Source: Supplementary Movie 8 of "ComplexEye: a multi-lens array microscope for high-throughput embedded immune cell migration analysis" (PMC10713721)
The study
The authors built a 16-lens array microscope that moves its optics under a stationary plate, and used it to film freshly isolated human blood neutrophils in 384-well plates while testing 1000 known bioactive compounds on migration induced by fMLP, a bacterial peptide.

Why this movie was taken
It comes from the compound screen and concerns "activity", the number of migrating cells relative to the fMLP control. Bright-field, no fluorescent marker. Six panels: top row fMLP alone (10 nM, stimulated control), PBS (unstimulated control) and compound R13 A3; bottom row compounds R4 B5, R8 C4 and R10 G7. Compound wells also received fMLP; compounds were used at 5 µM in 0.1% DMSO. Names give screen round and position; chemical identities are not given here. The printed percentages are values relative to fMLP, set at 100%. One frame per 8 s for about 1 h at 37 °C; clock in h:min:s. Scale bar 50 µm.

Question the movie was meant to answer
How do the number of migrating neutrophils and their behaviour compare between the two controls and the four compounds?

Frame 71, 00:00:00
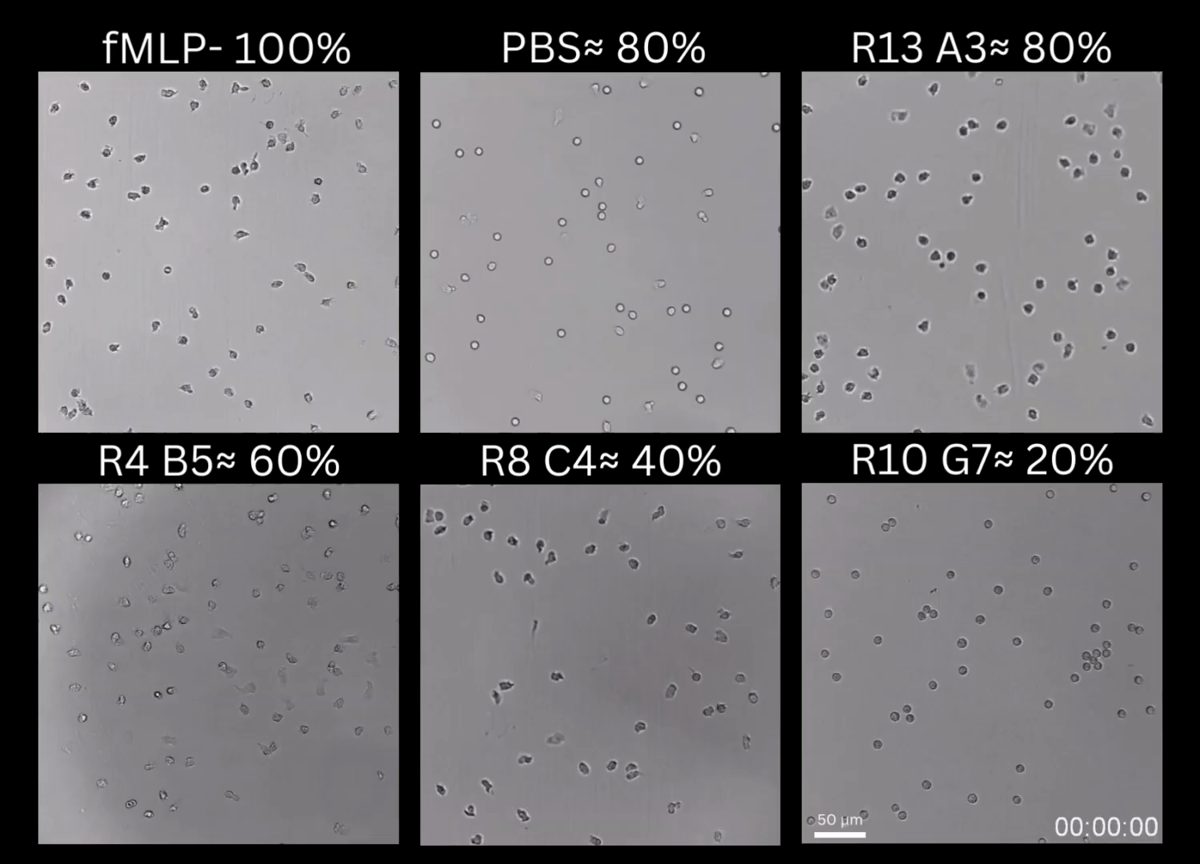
Human blood neutrophils crawl by amoeboid movement. In other work, fMLP binds the G-protein-coupled receptor FPR1, and Gi signalling through Gβγ, PI3K and Rac builds branched actin at a leading edge, while RhoA and myosin II contract the rear. If fMLP is uniform in these wells, as seems likely, it should trigger polarity and wandering (chemokinesis) rather than directed travel; a uniform field of attractant is known to be enough for self-polarization and random movement [PMC9038224]. The screen asks whether each compound changes how many cells engage this machinery.

Shape already separates the wells, although one frame cannot show movement. With fMLP, most neutrophils are irregular, with angular or tapered outlines, as expected of cells with active cortical actin. In PBS most are smooth, refractile spheres typical of resting cells, but roughly a third are flattened, pale or elongated, so a sizeable share is probably activated by isolation or contact with the plate. Cells in R13 A3 and R8 C4 are also largely irregular, so these compounds have not prevented shape change. R4 B5 mixes compact cells with thin, well-spread ones. In R10 G7 nearly every cell is round despite fMLP, some touching in small clusters, which suggests blocked receptor signalling or actin remodelling, or perhaps loss of viability; shape alone cannot distinguish these.

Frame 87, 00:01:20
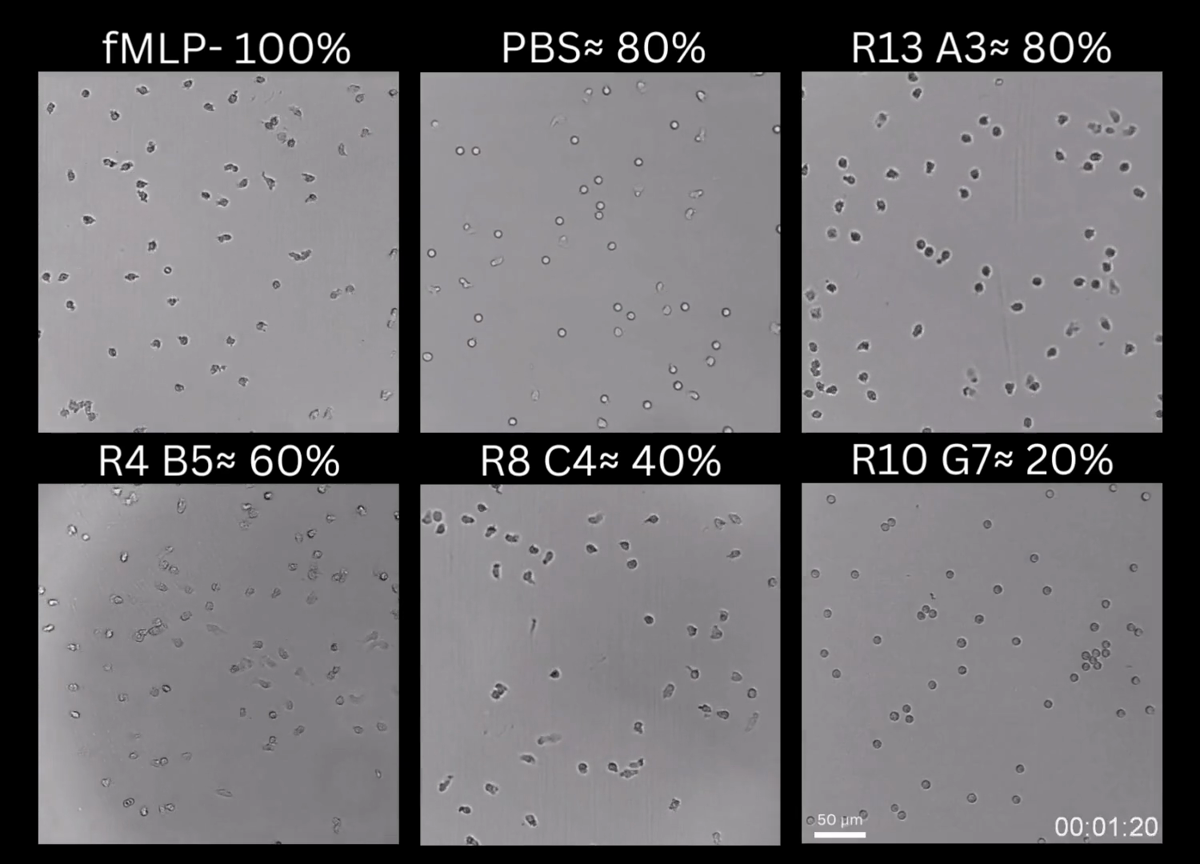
With fMLP, the neutrophils turn their polarity into crawling: in 80 s the typical cell ends about 10 µm away, roughly one cell length (net 8 µm/min), and a faster quarter goes beyond 16 µm, while outlines change. Neighbours head in different directions, which fits chemokinesis with each cell picking its own front. One round cell stays put, and near one corner several cells draw into a tight group, perhaps by chance or through short-range signals such as LTB4.

In PBS the spheres barely move beyond a small shared drift, while some irregular cells reshape and shift. The printed 80% is thus not obvious yet; more cells may activate over the hour.

R13 A3 cells crawl, but many cover less ground than with fMLP alone. In R4 B5 the thin, spread cells rearrange, so they are motile. R8 C4 cells stay irregular, yet many advance less than a cell length, suggesting weakened traction or unstable fronts rather than lost polarity. R10 G7 cells stay round and fixed, clusters included, so fMLP is not producing movement there.

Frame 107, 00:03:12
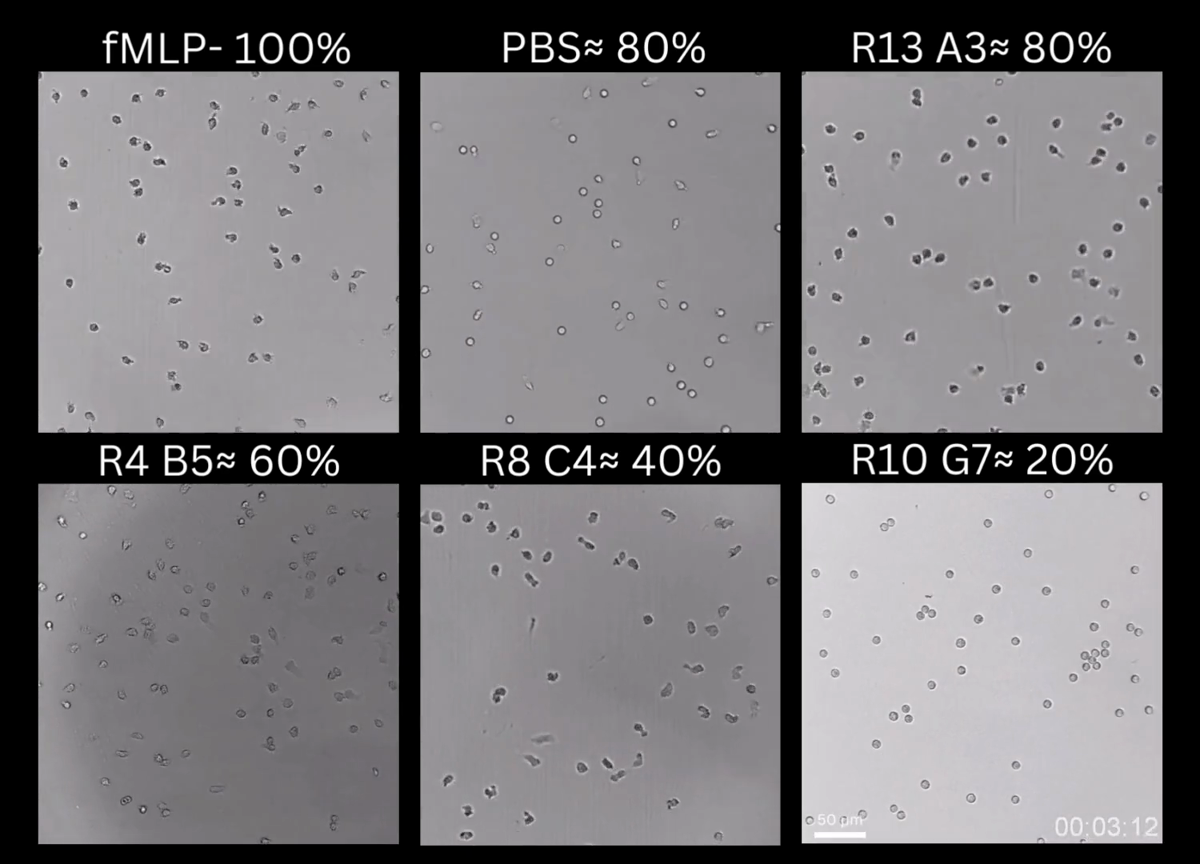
Under fMLP, the neutrophils keep renewing their fronts and retracting their rears, so most have moved to new positions and changed outline without a shared heading. The tight corner group has thinned out, which makes a chance encounter likelier than the sustained LTB4-driven clustering I raised earlier. R13 A3 cells also keep crawling and meeting, with three coming into contact near the well's lower edge.

PBS looks like two populations: the spheres only drift slightly, while about a fifth of the cells, mostly flattened or elongated ones, crawl more than 8 µm, probably primed by handling or adhesion. R4 B5 is also mixed, as thin, spread cells relocate while several compact, refractile cells hold position, perhaps because they have not adhered or activated.

Many R8 C4 cells change shape almost on the spot, supporting cortical activity that is poorly converted into traction or a lasting front. R10 G7 cells remain round and clustered in place (the brightness jumps are illumination), and their tiny shifts look passive. Signalling block and lost viability both remain possible.

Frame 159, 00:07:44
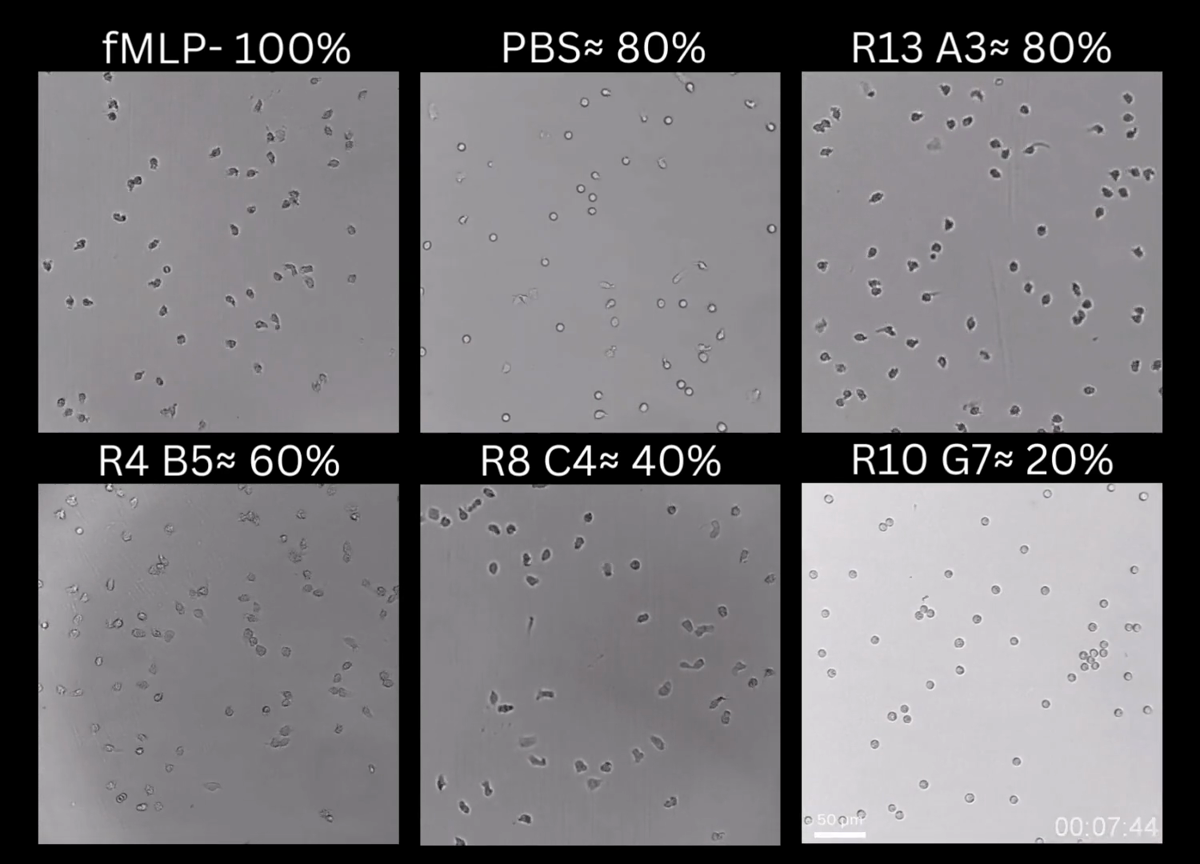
The neutrophils under fMLP sustain random crawling: over four and a half minutes neighbours trade places and form brief contacts that dissolve. The exception is the round cell noted earlier, which stays put while active neighbours pass beside it. It is also smaller, about 7 µm across against 8-9 µm for the crawlers, so it may be a dying cell or another blood cell rather than a neutrophil that ignores fMLP. R13 A3 cells also keep crawling, and the trio touching near the lower edge has separated, suggesting no lasting adhesion between cells.

In PBS, most spheres keep their arrangement apart from the shared drift, while the irregular cells reposition and briefly meet. A few former spheres are no longer where they were and may have activated. R4 B5 remains split between wandering spread cells and stationary compact ones.

R8 C4 shows the clearest uncoupling: many cells change outline yet end within about half a cell length of where they began, while a few travel. Active cortex without net movement fits poor front persistence, weak traction or failed rear release; bright-field cannot separate these. R10 G7 cells are still round, with no sign of delayed activation. Most are fixed, but a few have slid up to about 15 µm since the start while staying spherical, which looks like passive slipping of weakly attached cells.

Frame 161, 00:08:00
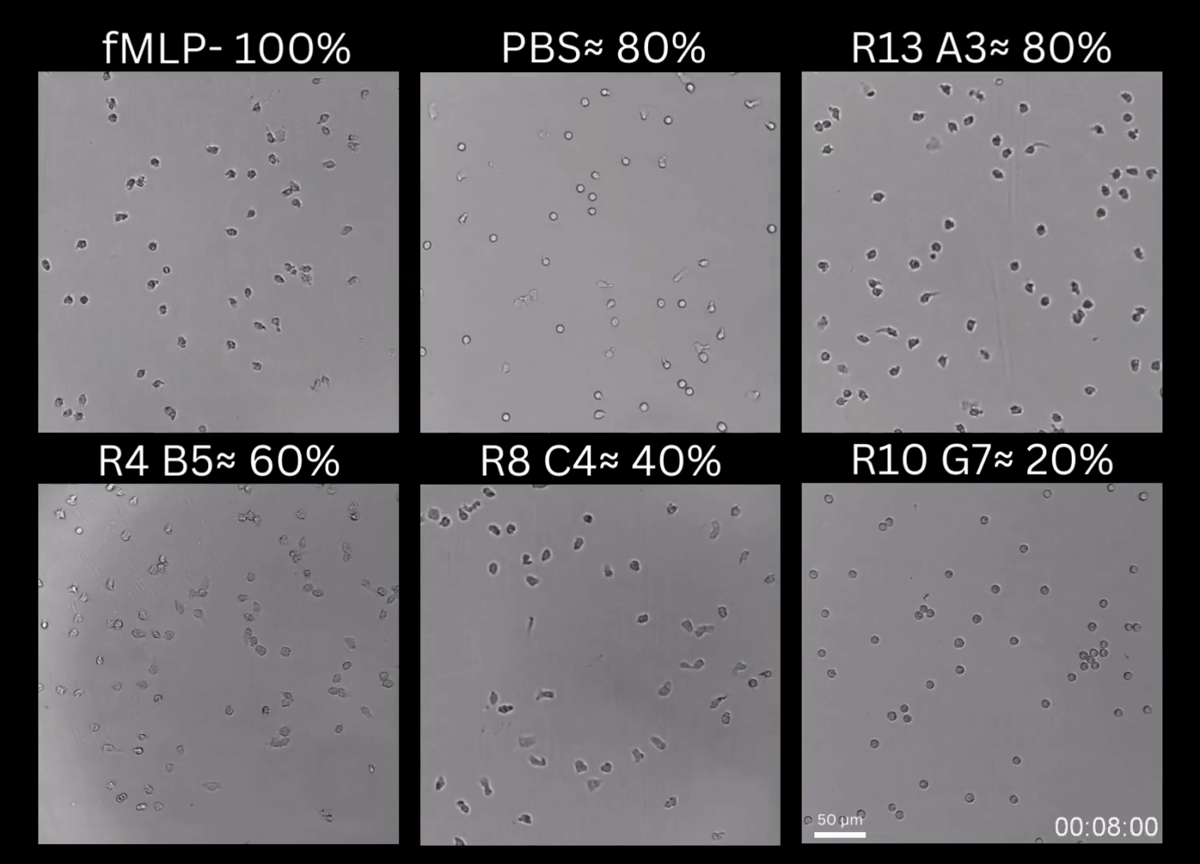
In only 16 s, an fMLP-stimulated neutrophil completes just a small part of its crawling cycle. Several cells shift by roughly 2-4 µm and slightly remodel their outlines, in differing directions. That matches the net rate of about 8 µm/min seen over the first 80 s, so movement over minutes probably comes from many small front advances and rear retractions rather than occasional jumps.

In PBS, most spheres hold position while some flattened cells remodel, so the resting and active populations persist. R13 A3 and R4 B5 cells make small shape changes and shifts, and R8 C4 cells stay irregular with little displacement. This interval is too short to rank those three.

R10 G7 cells keep their round outlines and cluster arrangement; the darkening of that well is an illumination change, not a cell response. With no visible protrusion, the compound's effect still looks like failure to polarize, with signalling block, actin inhibition and lost viability all unresolved.

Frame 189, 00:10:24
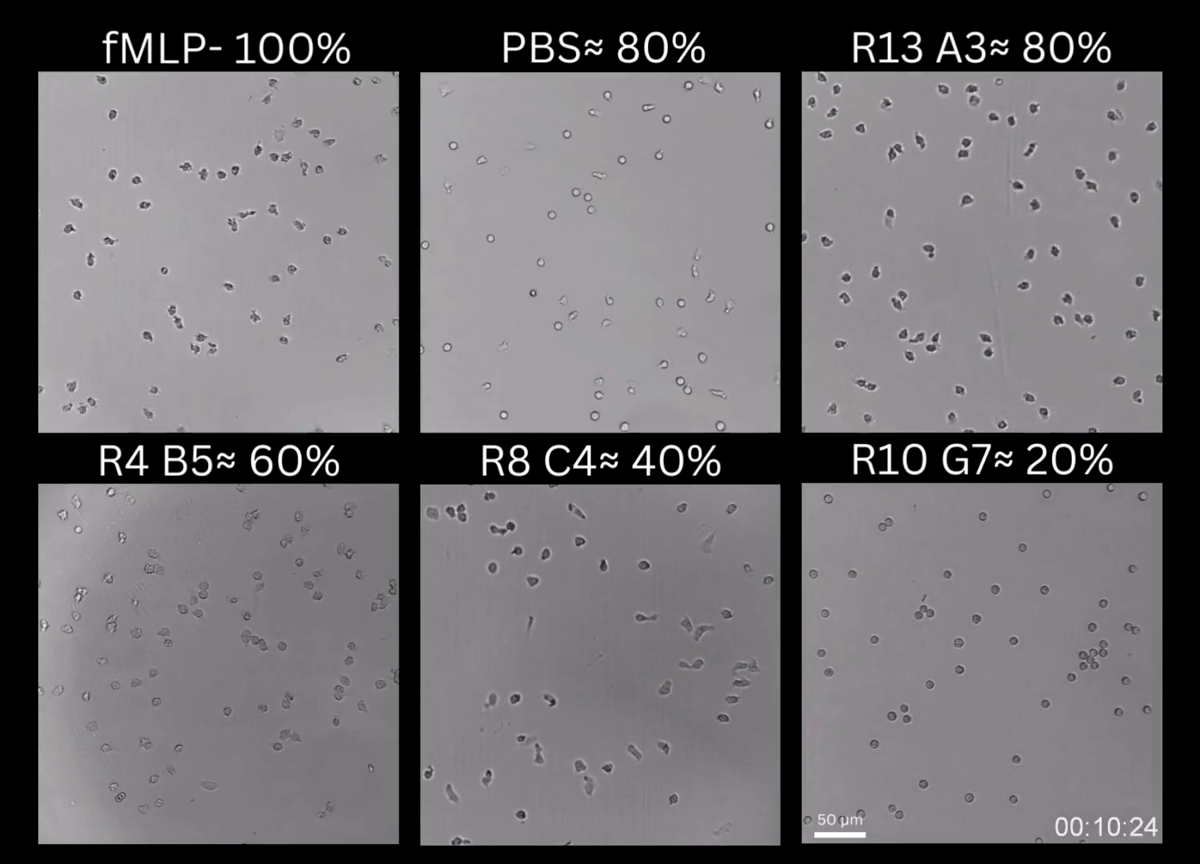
The fMLP-stimulated neutrophils keep crawling without a common heading. Groups form and break up within about a minute, yet a loose group in one lower corner persists throughout, its members reshuffling and perhaps gaining a cell or two. Weak local attraction, for example through LTB4, therefore stays possible beside chance. The round cell has still not moved.

R13 A3 cells rearrange almost completely in these 144 s and now end farther from their starting points than fMLP cells, about 20 µm against 11 µm. Their slower start has reversed, probably because they hold a heading longer; the compound leaves the motility machinery largely working.

PBS is livelier than its spheres suggest: about a third of its cells move more than 8 µm while the rest only drift together. One sphere in the central group seems to have been replaced by a flattened, elongated cell, possibly late activation. In R4 B5, several cells hold position, including an elongated, spread one, so spreading alone does not mean migration.

Many R8 C4 cells keep reshaping near their starting sites; one gains a thin process while its body stays put, compatible with a front or tail failing to complete the crawling cycle. R10 G7 cells are unchanged.

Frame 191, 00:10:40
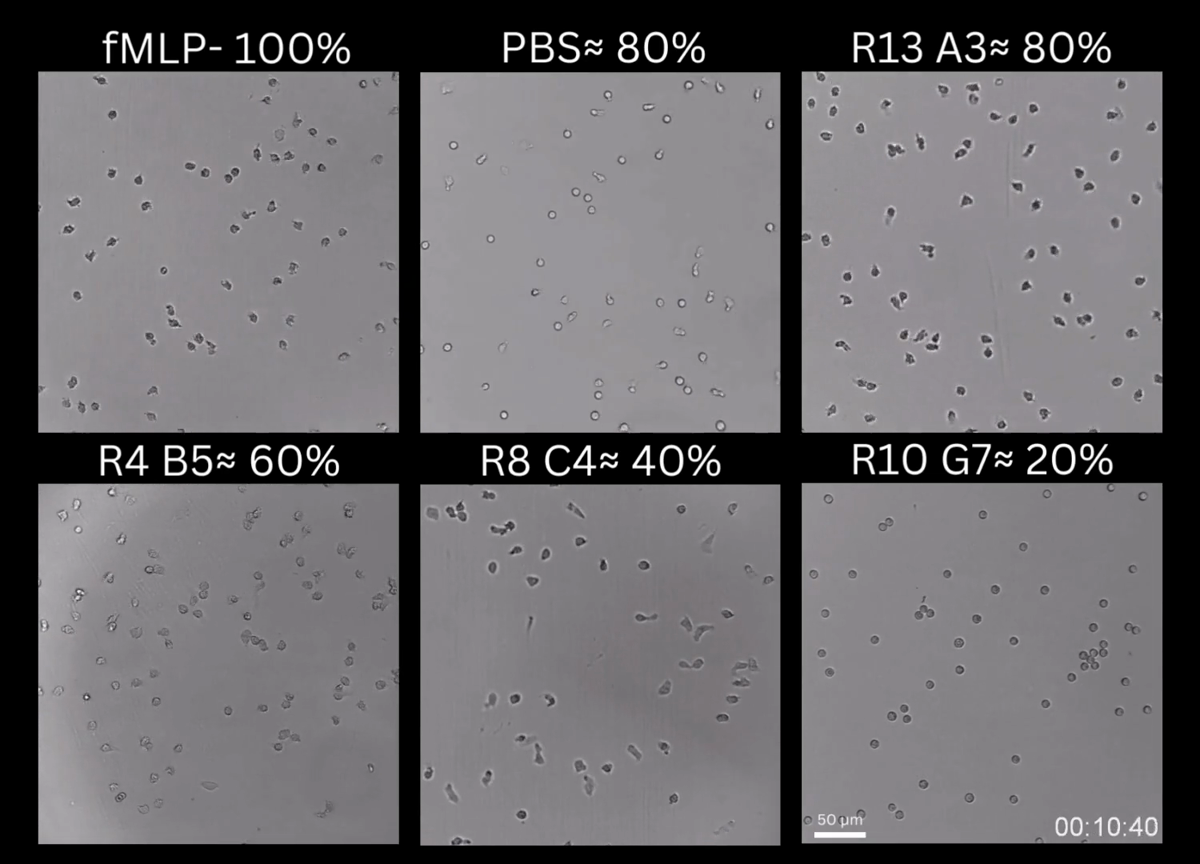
Under fMLP, individual neutrophils switch quickly between extending and compacting, as expected if the actin-driven front and the contractile rear take turns dominating. Over 16 s, several elongated or ragged cells become compact while others push out small projections. Most shift only 2-4 µm, but a few move about 6 µm, including one in a row of four that closes the gap to its neighbour and one in the loose corner group. This adjusts my earlier picture of uniformly small steps: crawling probably includes brief bursts near 20 µm/min. Contacts also form within seconds, so one snapshot of touching cells says little about attraction. The round non-responder stays put.

In PBS, a couple of elongated cells shorten while the spheres hold position, so shape cycling is still confined to the primed minority. R13 A3 and R4 B5 cells show slight reshaping and shifts. R8 C4 cells barely move, and R10 G7 cells remain round and fixed, which leaves the earlier explanations undecided.

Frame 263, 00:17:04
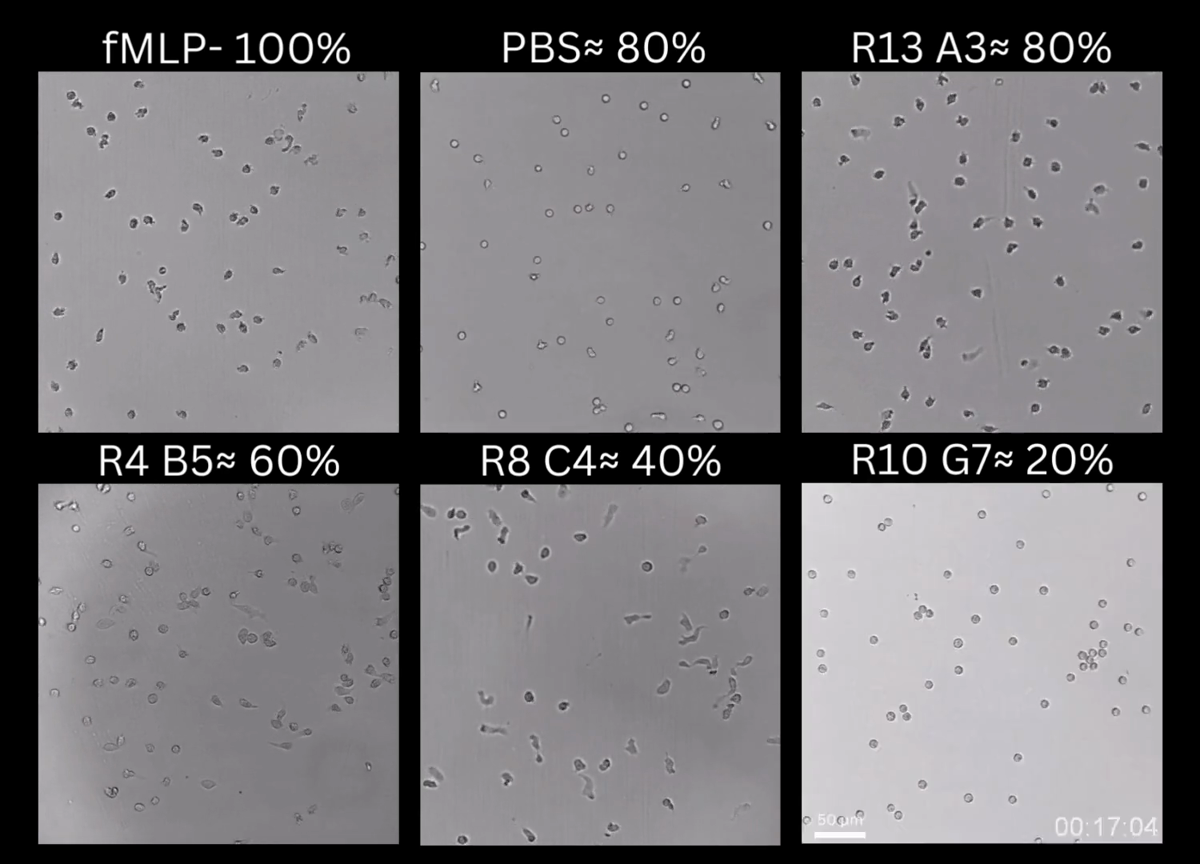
R8 C4 neutrophils seem to start the crawling cycle without finishing it. Over six minutes several stretch into long, bent or tailed shapes, especially among the crowded cells at one side, while many others end within a cell length or so of where they began. This shifts my weighting toward poor rear release: in other work, blocking ROCK or myosin II leaves human neutrophils highly elongated, with rears that fail to retract [PMC9630475]. Unstable fronts or excess adhesion remain possible.

With fMLP, cells rearrange almost completely and the loose corner group scatters, so my suggestion of LTB4 attraction there looks weaker. The round cell stays put even as active cells crowd beside it. R13 A3 cells also redistribute, some becoming thin and tailed. In R4 B5, a few spread cells elongate while compact groups persist.

In PBS, about fifteen neutrophils crawl 20-75 µm among the resting spheres, and several change between thin and rounded shapes on the way. Spontaneous migration is therefore substantial without added fMLP, although its bouts begin and end at different times in different cells, as low-level priming would predict. R10 G7 cells remain round, with no delayed polarization; their sudden brightening is illumination.

